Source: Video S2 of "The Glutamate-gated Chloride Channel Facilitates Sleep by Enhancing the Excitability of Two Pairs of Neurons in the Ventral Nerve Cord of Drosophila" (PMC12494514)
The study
The authors use RNAi, mutants, sleep recording and imaging in adult Drosophila to test what glutamate signalling and its receptor GluClα do in sleep, including in neurons of the ventral nerve cord (VNC).

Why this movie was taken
It is part of the calcium imaging of 23E10-GAL4 VNC neurons, with vGluT-Trojan-GAL80 restricting the driver to VNC neurons. The brain and VNC were dissected from 3-5-day-old flies and imaged in HL3 saline; after a stable baseline, glutamate (label: 10 mM) was delivered near the cell body. The neurons express the calcium sensor GCaMP7s, shown in false colour from 0 (dark/blue) to 4095 (white). The circle marks the measured region. The first frame is labelled UAS-Luciferin-RNAi (control) and the last UAS-GluClα-RNAi (knockdown), so the file seems to show two preparations one after the other; where it switches is not stated. Frame interval, moment of glutamate delivery and scale are not given.

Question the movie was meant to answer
Does the calcium signal in the circled neuron change when glutamate is applied, and does this differ between control and GluClα-RNAi?

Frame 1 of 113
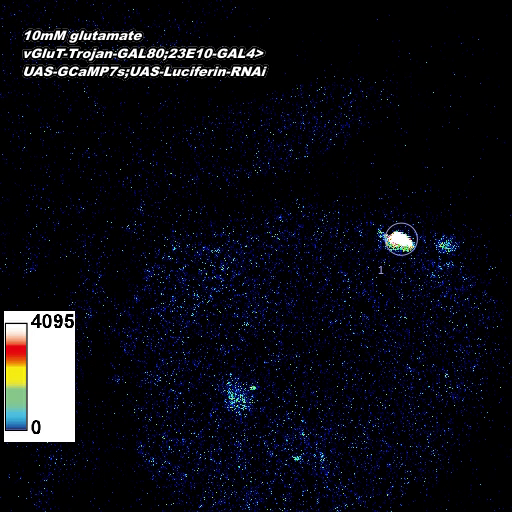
This is a neuron of the adult ventral nerve cord, still embedded in the dissected brain-VNC preparation, with its GluClα supply presumably intact because the control RNAi should have no target among the fly's own genes. Insect neurons usually keep their cell bodies in a rind around the neuropil, where the synapses lie. The 23E10 driver puts GCaMP7s in a few of these cells, and vGluT-GAL80 silences it wherever the vesicular glutamate transporter is expressed, so the labelled cells probably receive glutamate rather than release it. GCaMP7s brightens as cytosolic calcium rises, chiefly when depolarisation opens voltage-gated calcium channels. Glutamate can push this either way: GluClα passes chloride and usually hyperpolarises or shunts the membrane, whereas cation-permeable glutamate receptors, or relief from inhibitory partners, would excite it.

The circled soma already has a strong GCaMP7s signal, with most of it at the top of the scale, while a neighbouring soma and another more distant patch are faint. This suggests high resting calcium and ongoing activity, although high sensor expression could look the same. Because the signal is saturated, a fall in calcium would show more readily than a further rise. Nothing yet shows that glutamate has arrived, so I take this as probable baseline.

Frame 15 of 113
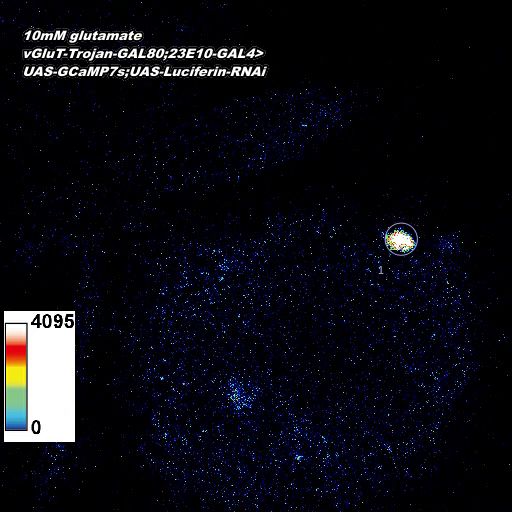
The circled neuron's cytosolic calcium stays high and, if anything, first edges up: its GCaMP7s signal grows by roughly a tenth over the first ten frames, then slips back toward its starting level by the end of the interval. Its core stays at the top of the scale, so both changes are probably larger than they look. A small glutamate-driven excitation, or relief from inhibition, could produce such a rise, and the late slip could be the first sign of inhibition.

The other labelled structures move the opposite way during the rise. The neighbouring soma falls to about a third of its starting signal, the distant patch loses about a quarter, and the thin process beside the circled soma, probably the start of its neurite, is nearly lost. The unlabelled tissue around them keeps its level, so the whole field is not simply dimming. Different cells could respond with opposite signs, but one soma brightening while its own neurite fades fits a slow change of focal plane better. With no sharp onset, I read this mainly as baseline with some drift; GluClα-driven inhibition would be more convincing as a distinct drop in the circled cell alone.

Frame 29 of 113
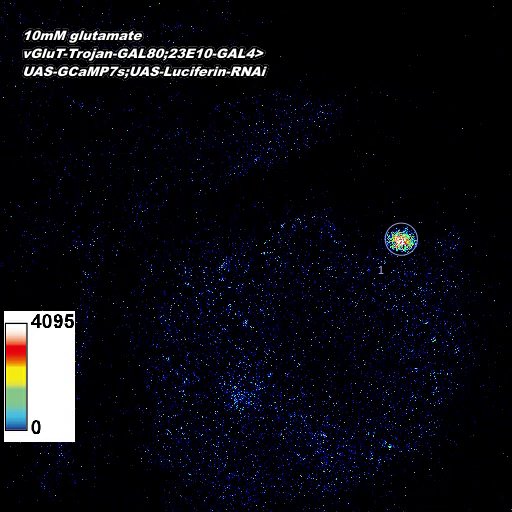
The circled neuron's cytosolic calcium now appears to be falling: its GCaMP7s signal drops steadily, without a step or a rebound, to a little over half of its earlier peak, and its saturated core breaks into a patchy mix of middle values. If glutamate has arrived, this is the direction GluClα would predict. Chloride entry would hyperpolarise or shunt the membrane, voltage-gated calcium channels would open less, and pumps would clear the remaining calcium. In fly T4 visual neurons, glutamate does hyperpolarise the cell and lower its input resistance, and GluClα RNAi blocks this (PMC8891015). Inhibition through presynaptic partners could look the same.

The unlabelled tissue keeps its level, so dimming of the whole field does not explain the fall. However, the neighbouring soma and the distant patch also keep fading, the ganglion has slid slightly sideways, and the elongated soma becomes smaller and rounder as it dims. These changes would follow if labelled cells were leaving the focal plane, and bleaching of the sensor would spare unlabelled tissue. Because the fall is gradual and the delivery time unknown, I call it a probable calcium fall, not yet proof of GluClα action.

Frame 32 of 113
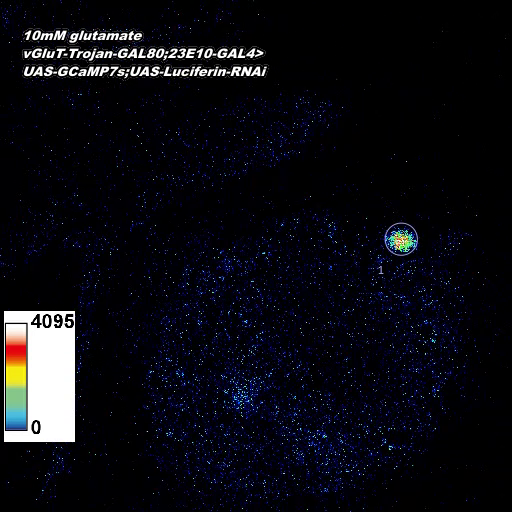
The circled neuron's cytosolic calcium is still falling, at about the same pace as before: its GCaMP7s signal ends at a little under half of its early peak, with only a small, broken high core among middle values. The fall neither levels off nor rebounds, and no abrupt step marks a sudden opening of chloride channels. A slow, continuing loss would fit weak or gradually arriving glutamate inhibition, with pumps clearing calcium faster than it enters, and it would equally fit a spontaneous easing of activity.

The distant labelled patch changes no more than its own flicker over these few frames, so it cannot separate inhibition of one cell from a slow focal shift or sensor bleaching. Nearly all of the soma now reads below saturation, so a further calcium change in either direction should be easier to detect.

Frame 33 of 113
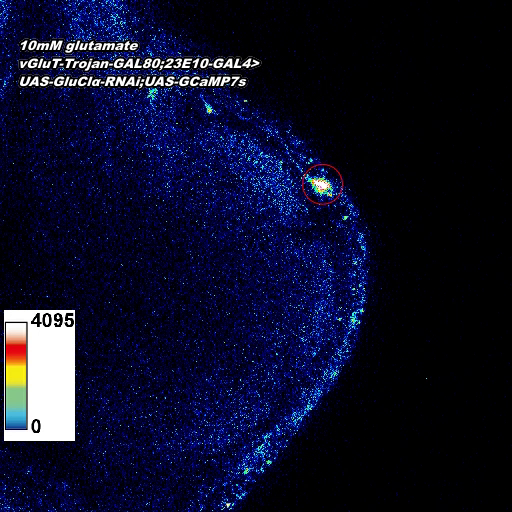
This is a different animal's neuron, now with GluClα knocked down, so the jump to a strong GCaMP7s signal is not a calcium recovery in the control cell. The control record ended with its signal lowered and no rebound, which fits glutamate inhibition but leaves focal drift open.

The new circled soma lies in the thin cell-body rind at the ganglion's edge, and its tapered end may be the start of its neurite. Its core is saturated, suggesting substantial resting calcium. However, the surrounding tissue is also brighter, so sensor level or imaging gain may differ, and absolute signals cannot be compared between the two cells.

The same driver runs the RNAi and the sensor, so knockdown should be confined mainly to the 23E10 neurons, leaving GluClα in their partners. If the control's fall needed the cell's own GluClα, this neuron should hold its calcium, or even raise it through excitatory receptors; inhibition through partners should persist. I take this as probable baseline.

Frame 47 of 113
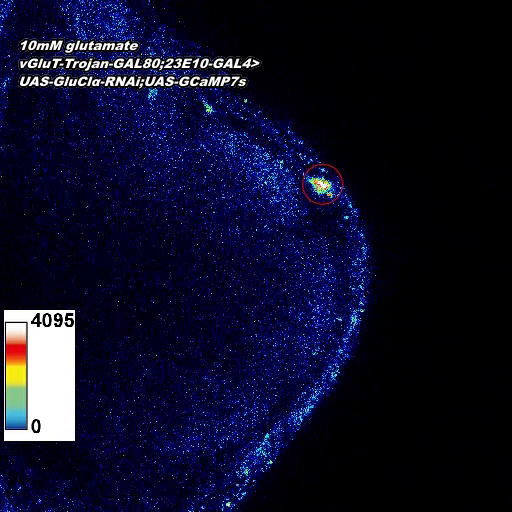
The GluClα-knockdown neuron holds its cytosolic calcium nearly steady for most of this interval and then loses a little: its GCaMP7s signal drops by a tenth or slightly more at the end, where the saturated core becomes about half its earlier size. This is a little beyond the flicker between neighbouring frames, but it is brief so far, and I cannot yet tell a start of decline from a passing dip. No sharp rise suggests that excitatory glutamate receptors have been unmasked, although saturation could hide a modest one.

The small bright spot beside the soma, the cell-body rind and the neuropil hold their level, and the ganglion stays in place, so sideways drift or dimming of the whole field does not explain the dip. A small calcium fall, a slight change of focus at the soma, or bleaching of its sensor all remain possible.

The near-steady signal does not yet show protection by the knockdown. The control neuron also stayed near its starting level over a similar number of frames before falling clearly, and glutamate may not have arrived here. The informative test is whether this cell now follows the control downward.

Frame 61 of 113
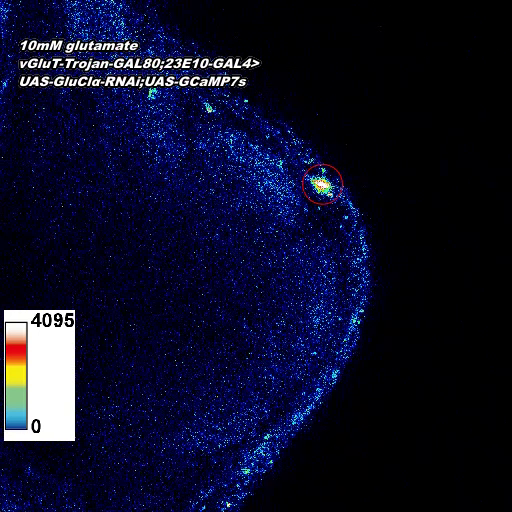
The GluClα-knockdown neuron keeps most of its cytosolic calcium signal and does not follow the control's steep fall: its GCaMP7s signal recovers in part from the dip and then flickers around nine-tenths of its starting level, with a saturated core smaller than at first. The partial recovery means that the dip was not a plunge and not bleaching alone, but the failure to return fully leaves a small net loss. The soma, rind and neuropil stay almost in place.

At the same number of frames into its own record, the control neuron was down to a little over half of its peak. If both records share the same timing and glutamate has arrived here, the difference is what loss of the cell's own GluClα predicts: less chloride entry, so less hyperpolarisation and more continued calcium influx. However, this knockdown record is much longer than the control's, so delivery may come later and this may still be baseline. No rise suggests excitation, although saturation could hide a small one.

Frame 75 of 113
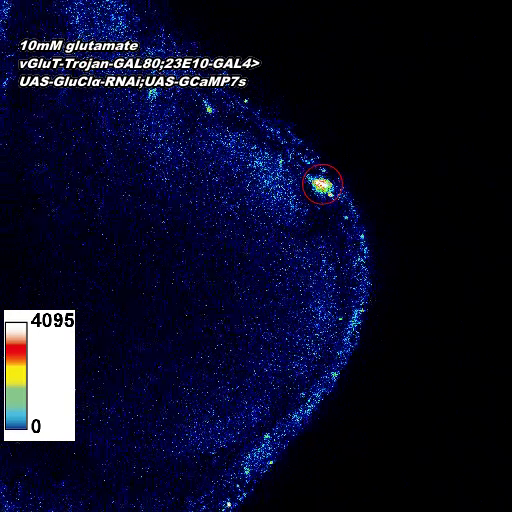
The GluClα-knockdown neuron's cytosolic calcium signal settles slightly lower: its GCaMP7s signal now flickers around four-fifths of its starting level, and the saturated core is about half its original size. A brief weakening late in the interval recovers and is no larger than the flicker, but the level around which the cell flickers has moved down. There is no rise.

This record has now run for more frames than the whole control record, in which the soma lost more than half of its peak signal, so this cell's decline is much shallower. If frame rate and delivery time are similar, this fits a control fall that needed the neuron's own GluClα, with inhibition through partners, whose GluClα should be intact, contributing at most a small part. The surrounding tissue dims by only a few percent, so most of the loss belongs to the labelled soma, either as a small calcium fall or as slow bleaching of its sensor. Later glutamate delivery remains possible, and with one cell per genotype, the control's focal drift could also create the difference.

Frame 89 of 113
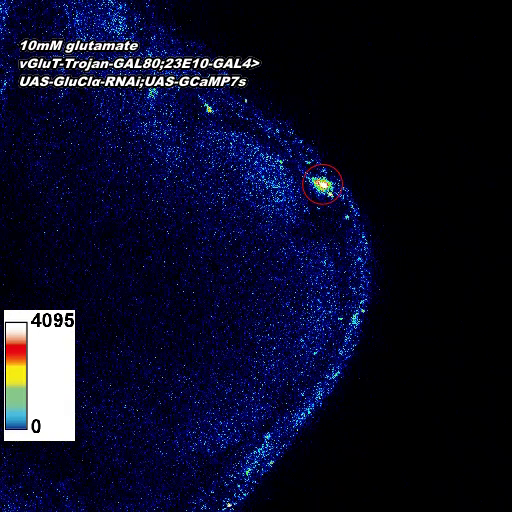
The GluClα-knockdown neuron's cytosolic calcium changes little: its soma keeps a compact GCaMP7s core, now with few saturated points, and its signal flickers around four-fifths of the starting level, with a hint of weakening at the end and no rise. The cell body and rind stay almost in place, so sideways drift is not hiding a large response.

This shallow loss remains consistent with the cell lacking enough GluClα for glutamate to suppress its calcium influx strongly, but adds little without a known delivery time. It also allows a less specific reading. GCaMP7s binds calcium tightly, so in a cell with high resting calcium the sensor itself could be nearly full and report a modest hyperpolarisation poorly. A neuron stressed by dissection might likewise hold high calcium and respond weakly. The knockdown itself could raise resting calcium: in fly T4 neurons, GluClα RNAi depolarised the resting membrane by about 12 mV (PMC8891015). This cell has not yet shown that it can lower its calcium sharply.

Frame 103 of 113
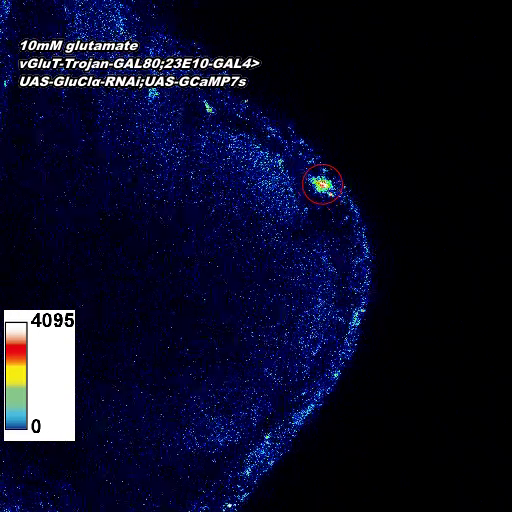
The GluClα-knockdown neuron's cytosolic calcium signal eases down again: between the start and the middle of this interval its GCaMP7s signal slips from about four-fifths to about two-thirds of its starting level, recovers only slightly, and keeps few saturated points. The loss is gradual and within reach of a slow drift, but it persists, so it is more than flicker. The soma keeps its outline and place in the rind.

The rind and neuropil have dimmed by no more than about one part in twenty, so dimming of the whole field is too small to explain the soma's loss. A real calcium fall, bleaching confined to the sensor in this cell, or a slight change of depth could do so. If the fall is real, knockdown may have slowed glutamate inhibition without removing it, because RNAi often leaves some receptor and the partners keep theirs. The slower course than the control's still fits reduced chloride entry through the cell's own GluClα. It also fits poor glutamate access: in flies, astrocyte-like glia take up glutamate through EAAT1 (PMC6487374), and access could differ between preparations even at 10 mM.

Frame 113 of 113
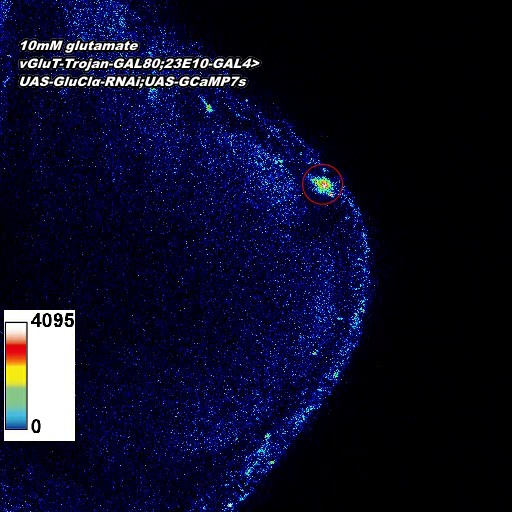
The GluClα-knockdown neuron ends its record with its cytosolic calcium signal clearly lower than at the start: its GCaMP7s signal flickers near two-thirds of the starting level, only a few points still reach the top of the scale, and the soma stays in place. There is little further decline here, no sharp fall and no rise.

Across the movie, both neurons lose signal, but on different courses. The control loses more than half of its peak within about twenty frames, whereas the knockdown neuron loses about a third over eighty. This fits glutamate normally opening the cell's own GluClα, with chloride entry restraining depolarisation and voltage-gated calcium influx, and knockdown weakening that brake. The absence of a clear rise gives no sign that excitatory receptors were unmasked.

The mechanism remains possible rather than shown, because delivery is unmarked, frame intervals may differ, the control may have drifted in focus, slow sensor bleaching could account for the knockdown cell's loss, and each genotype is one cell. Saline-only delivery and proof that the knockdown cell can lower its calcium sharply would test it.

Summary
Glutamate can restrain a fly neuron by opening GluClα: chloride entry hyperpolarises or shunts the membrane, voltage-gated calcium channels open less, and pumps lower cytosolic calcium. In fly T4 neurons, glutamate hyperpolarises the cell and GluClα RNAi blocks this (PMC8891015). GCaMP7s reports the calcium step, not the chloride current. Times are frame numbers only, because the interval is not given.

In the control (frames 1–32), the circled VNC neuron begins with a near-saturated soma, brightens by about a tenth to frame 10, and then falls steadily to a little under half of that peak by frame 32, with no step or rebound. This is probably a calcium fall, although its neurite and a neighbouring soma fade earlier and the ganglion slides slightly.

In the GluClα-knockdown preparation (frames 33–113), another neuron declines more slowly: about nine-tenths of its start by frame 61, four-fifths by frame 75 and two-thirds at the end. The surrounding tissue dims only a few percent and stays nearly in place. Reduced chloride entry through its own GluClα would explain the shallower course, but the movie does not show that current.

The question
The movie answers partly. Both neurons' calcium signals go down, the control's faster and further: at about thirty frames into each record, the control keeps about half of its peak and the knockdown neuron more than four-fifths of its start. The direction is as expected if GluClα mediates glutamate inhibition, but the knockdown signal does not simply persist. The paper's companion movies, apparently of the same two preparations, show how variable this is. At 5 mM the control falls by more than a third while the knockdown neuron barely changes, but at 20 mM the knockdown neuron also loses nearly half, over more frames than the control. Neither neuron here shows a clear excitatory response. The movie cannot tie the control's fall to glutamate: delivery is unmarked, focus may have drifted, sensor bleaching was not measured, initial signals differ, and each genotype has one cell.

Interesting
First, the falls are gradual, with no onset that marks drug arrival. Slow glutamate diffusion, slow calcium clearance, or signalling through the fly's single mGluR, which couples to Gi and Gq (PMC3662090), could do this beside GluClα. Low confidence, since drift and bleaching also fit. Marked delivery, a calcium-insensitive red reference and mGluR knockdown would separate these.

Second, labelled control cells differ: the circled soma brightens slightly while its neighbour loses two-thirds of its signal by about frame 15. 23E10 neurons may differ in resting activity or glutamate sensitivity. The difference is clear, but focus is the likelier cause, because the same neighbour starts brighter in the 20 mM movie and is almost absent in the 5 mM one. Volumetric ratiometric imaging, followed by GluClα staining, would test this.

Third, knockdown exposes no evident glutamate excitation and leaves a slow decline. These somata may have few cation-permeable glutamate receptors, RNAi may leave some GluClα, or a nearly full sensor may hide a rise. Low confidence. Voltage recording or a lower-affinity calcium sensor, with a depolarising control such as high potassium, would distinguish them.

